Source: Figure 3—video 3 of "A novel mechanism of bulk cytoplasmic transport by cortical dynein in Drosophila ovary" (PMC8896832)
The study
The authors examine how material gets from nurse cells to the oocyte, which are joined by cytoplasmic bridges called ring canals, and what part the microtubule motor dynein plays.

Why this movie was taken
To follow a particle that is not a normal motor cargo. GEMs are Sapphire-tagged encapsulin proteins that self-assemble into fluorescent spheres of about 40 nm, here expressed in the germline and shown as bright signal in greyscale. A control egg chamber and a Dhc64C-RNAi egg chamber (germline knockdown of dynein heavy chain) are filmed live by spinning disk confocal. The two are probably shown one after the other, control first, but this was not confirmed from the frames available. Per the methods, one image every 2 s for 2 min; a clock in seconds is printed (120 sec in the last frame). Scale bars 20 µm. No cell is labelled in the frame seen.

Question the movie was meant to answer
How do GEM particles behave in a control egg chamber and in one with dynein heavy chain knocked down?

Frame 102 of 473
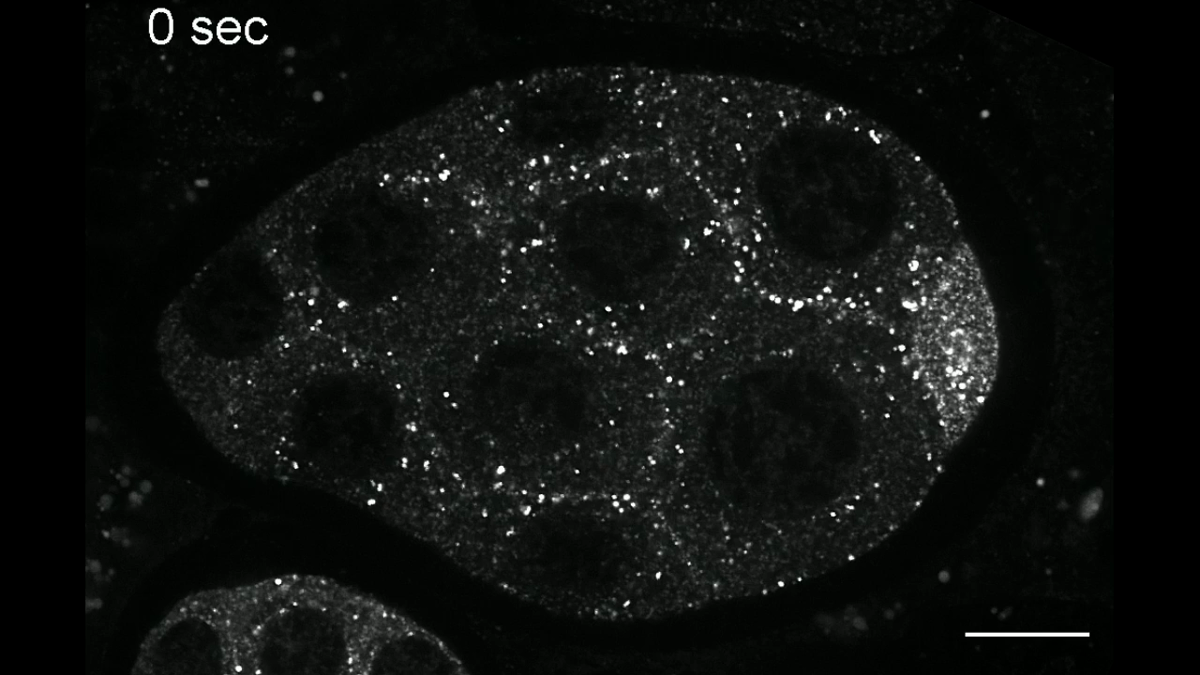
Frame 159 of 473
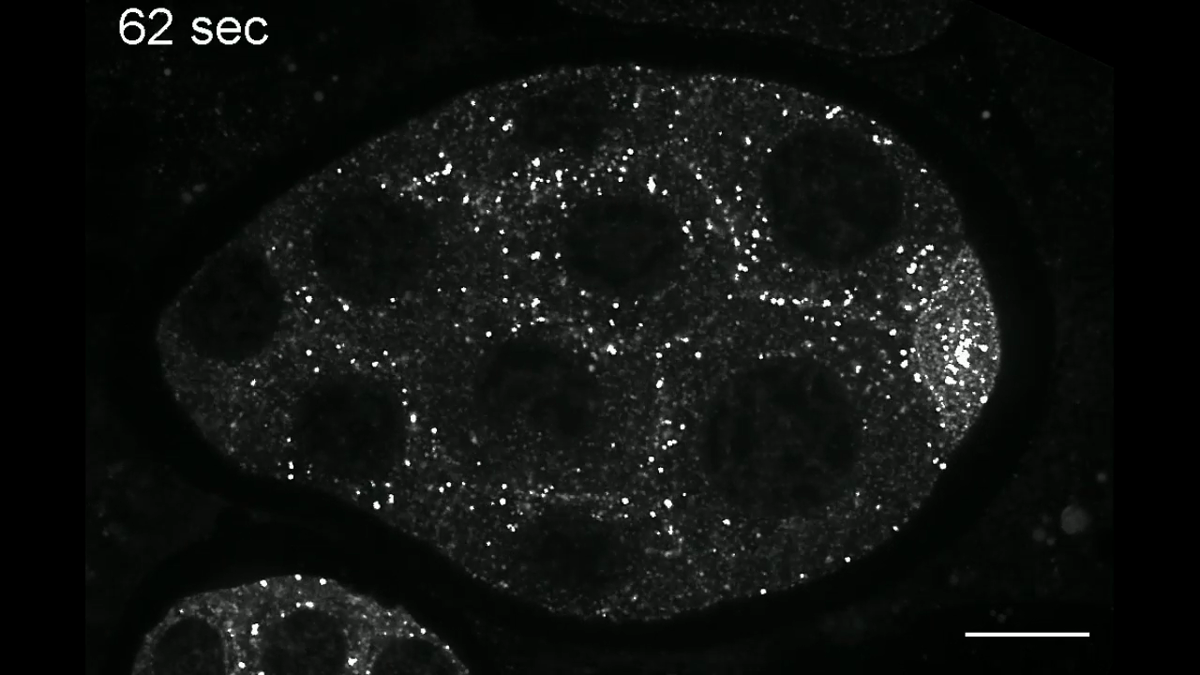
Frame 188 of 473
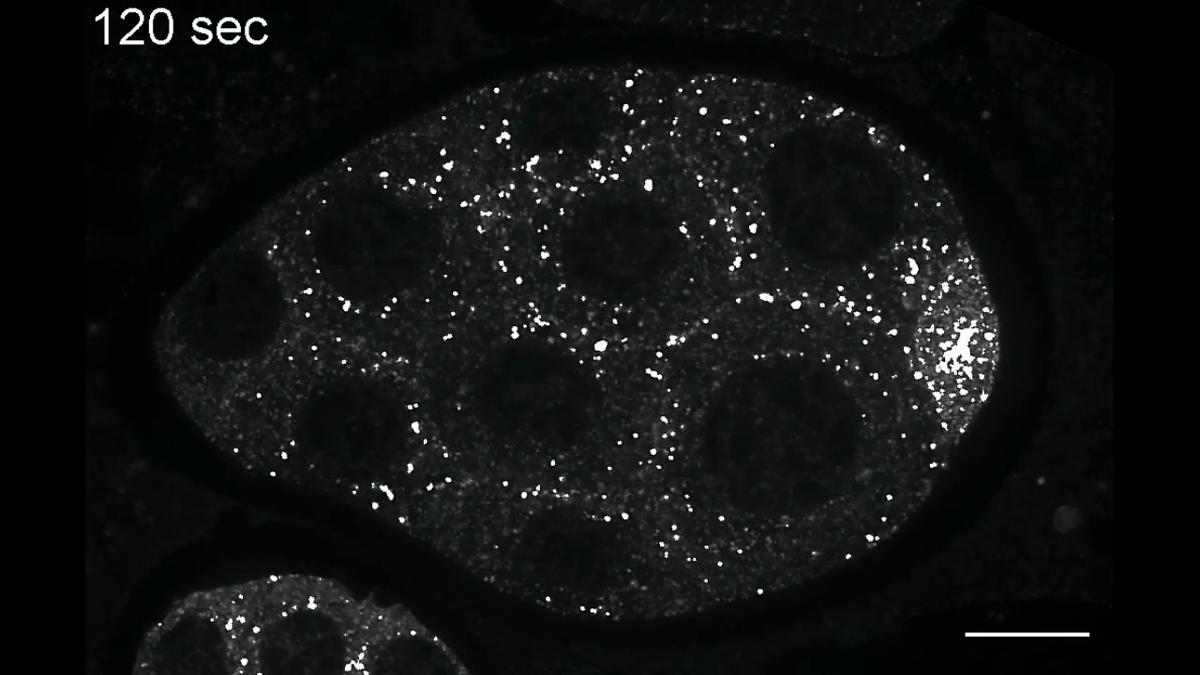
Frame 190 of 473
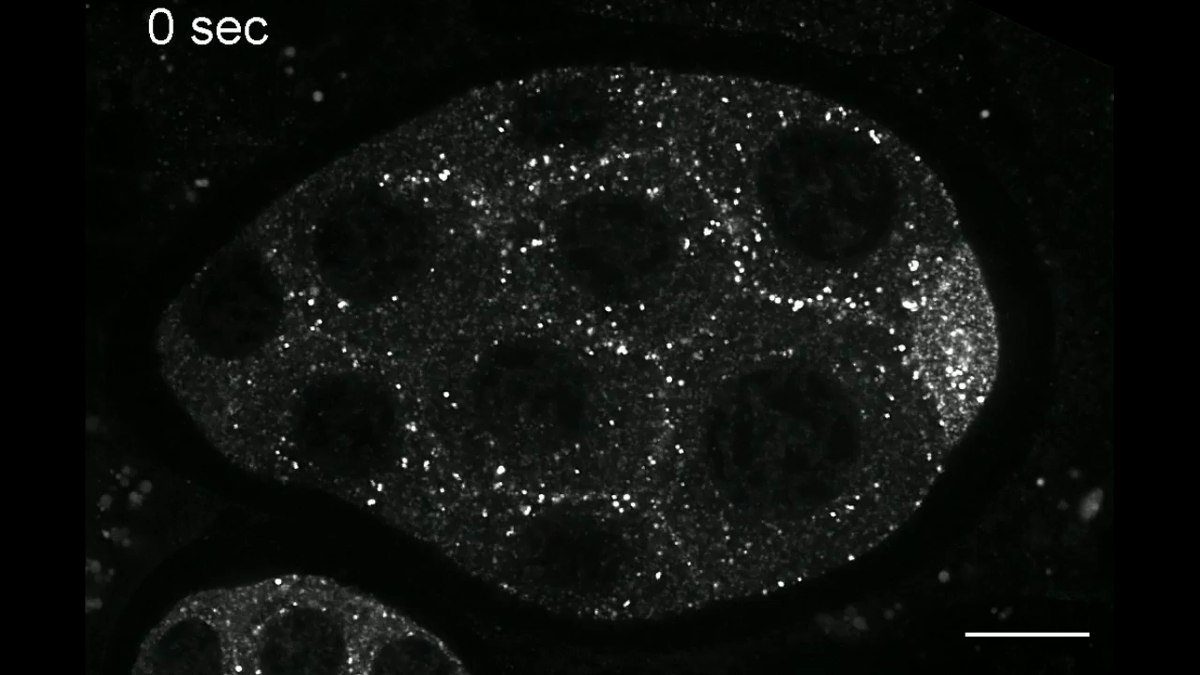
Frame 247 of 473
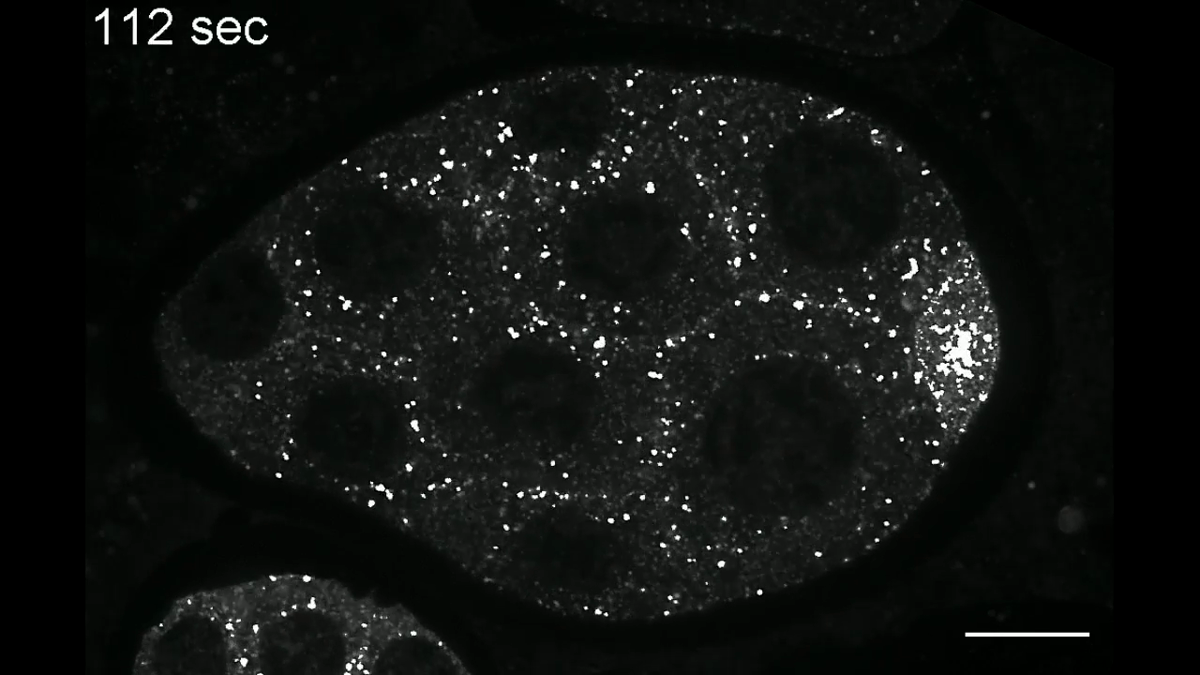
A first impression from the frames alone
GEM clusters coarsen through the control germline and its neighbour but not in the dynein knockdown. Seen: nurse-cell clusters in the control become fewer and bolder from 0 to 120 s, and those in the neighbouring chamber also become bolder. Knockdown clusters keep their sizes and some dim. Brightening runs against ordinary bleaching. Inference: dynein-dependent stirring may make clusters collide and stick, so cluster growth could itself report active mixing, apart from displacement. Nurse-cell speckle hardly falls, so the added signal is unexplained and may come from another depth; focus drift remains a rival.

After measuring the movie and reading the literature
Particles look bolder, but image processing likely explains it
In the one recording of a normal fly egg chamber, fluorescent particles look bolder over two minutes, but in the nurse cells their number does not fall, and the way they brighten looks more like a drifting image adjustment than particles sticking together.

The deciding evidence, raw image stacks from several chambers, was not available. What follows rests on one control and one knockdown recording, both compressed and clipped.

In a normal egg chamber dynein keeps nurse-cell cytoplasm moving and carries inert GEM particles to the oocyte. The first reader saw clusters become fewer and bolder in the control and its neighbour, but not after dynein knockdown, and suggested that stirring makes particles stick.

Bolder is correct in both control chambers. Near-saturated pixels rise 2.6-fold in nurse cells, about eightfold in the oocyte and tenfold in the neighbour, and halve in the knockdown. Fewer is not: nurse-cell spots go from 516 to 526. Comparing a fixed fraction of brightest pixels, which ignores brightness scaling, components rise at three of four levels and fall by 10% at one. A synthetic merger of 100 pairs lowers two of those levels by 7-10%, so limited merging is not excluded. The neighbour falls at two of three levels and the oocyte at both, though the oocyte is partly saturated.

The manner of brightening argues against cluster growth. A spot that only gains light keeps a rim of constant area. Rims around compact spots shrank in all three control regions, from 10.8 to 6.0 pixels in nurse cells, but not in the knockdown; the control histogram split into dark and saturated. Simulated gain did not do this. Whole-field percentiles up to the 98th stayed nearly fixed while outside bodies faded. A drifting brightness curve fits best. Histogram-matching bleach correction could cause it and is known to fail when the distribution changes.

That cause is untested. Exact matching should also hold the brightest percentiles, which rise. A freely tuned toy model gave the right direction for most features but brightened the oocyte's dim pixels and under-shrank the rims. The paper's passages I read mention no such correction. Focus drift is a serious rival: nuclei change outline and the knockdown field dims unevenly.

The effect did not repeat in the one other GEM movie: weak spots 128 to 122, bright ones 24 to 32, oocyte signal down. The paper plots motion and oocyte accumulation, not coarsening. Activity-driven coarsening is already described for synthetic droplets in other cells. A central oocyte aggregate remains possible, but this video cannot establish it or dynein's part in it.

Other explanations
A. True dynein-driven coalescence in nurse cells (about 8%). For: absent in 1 of 1 knockdown recording; the 2% level falls by 10%; neighbour falls at 2 of 3 levels; small rise of bright spots in video 4. Against: nurse-cell spot counts steady, components rise at 3 of 4 levels, rings shrink, histogram splits.
B. Clustering or packing in the oocyte only (about 12%; can coexist with the artefact). For: a bright central patch by about 60 s and fewer components at 2 of 2 levels. Against: the brightness change is strongest there and saturation blocks a count; video 4 oocyte signal falls; oocyte accumulation is already reported.
C. Focus or depth drift as main cause (about 18%). For: nuclear outlines and outside bodies change shape, the knockdown field dims unevenly, and dim-spot area falls in the oocyte (11.4->8.4 px, with only 8 spots left) and neighbour (14.8->13.0, 6 spots left). Against: nurse-cell dim spots barely change (14.4->13.3) while bright-spot rings nearly halve, and focus does not readily give a split histogram with steady lower percentiles.
D. Sapphire photoactivation (under 5%). For: some spots brighten in place. Against: control median barely moves, knockdown spots dim. My photochemistry search returned nothing usable, so this is untested.
E. Noise or compression alone (under 3%): change is too large and steady.

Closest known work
Nearest opened: PMC10541124 (passages; synDrops preprint). Same: cellular activity (ATP, actomyosin) drives growth of particle assemblies by coalescence. Differs: engineered sticky droplets in yeast and mammalian cells, number really falls while intensity rises after 10 minutes, not dynein or fly germline. Left as new: only a possible dynein-dependent case with GEMs, which these data do not support.
PMC8896832 (source, opened): dynein-dependent GEM motion and oocyte accumulation; no coarsening.
PMC7871415 (opened): bleach-correction plugin; histogram matching forces the first frame's histogram and is wrong when the distribution changes. General warning, not about this dataset.
PMC9424315 (abstract only): cytoplasmic forces reorganise nuclear condensates in mammalian oocytes.
PMC11245105, PMC10027447 (abstracts only): GEM tools and diffusion.

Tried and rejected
A check returned nothing (probably timed out) and was replaced by a check. Histogram matching of in-frame pixels with coarse grey levels, pure gain, spot gain and cluster-only gain all failed to reproduce the change. Track slopes are mixed: 55% of 585 control nurse-cell tracks brighten, 62% of 84 in the oocyte, 59% of 46 in the neighbour, so in-place brightening is weakly favoured but linking errors and saturation prevent a firm reading. The rank test is only modestly sensitive and was run on compressed, resized video. Figure 2-video 9 has nearly constant percentiles, compatible with equalising but also with little bleaching or held frames; not used as proof. Search for the laboratory's correction method found nothing.

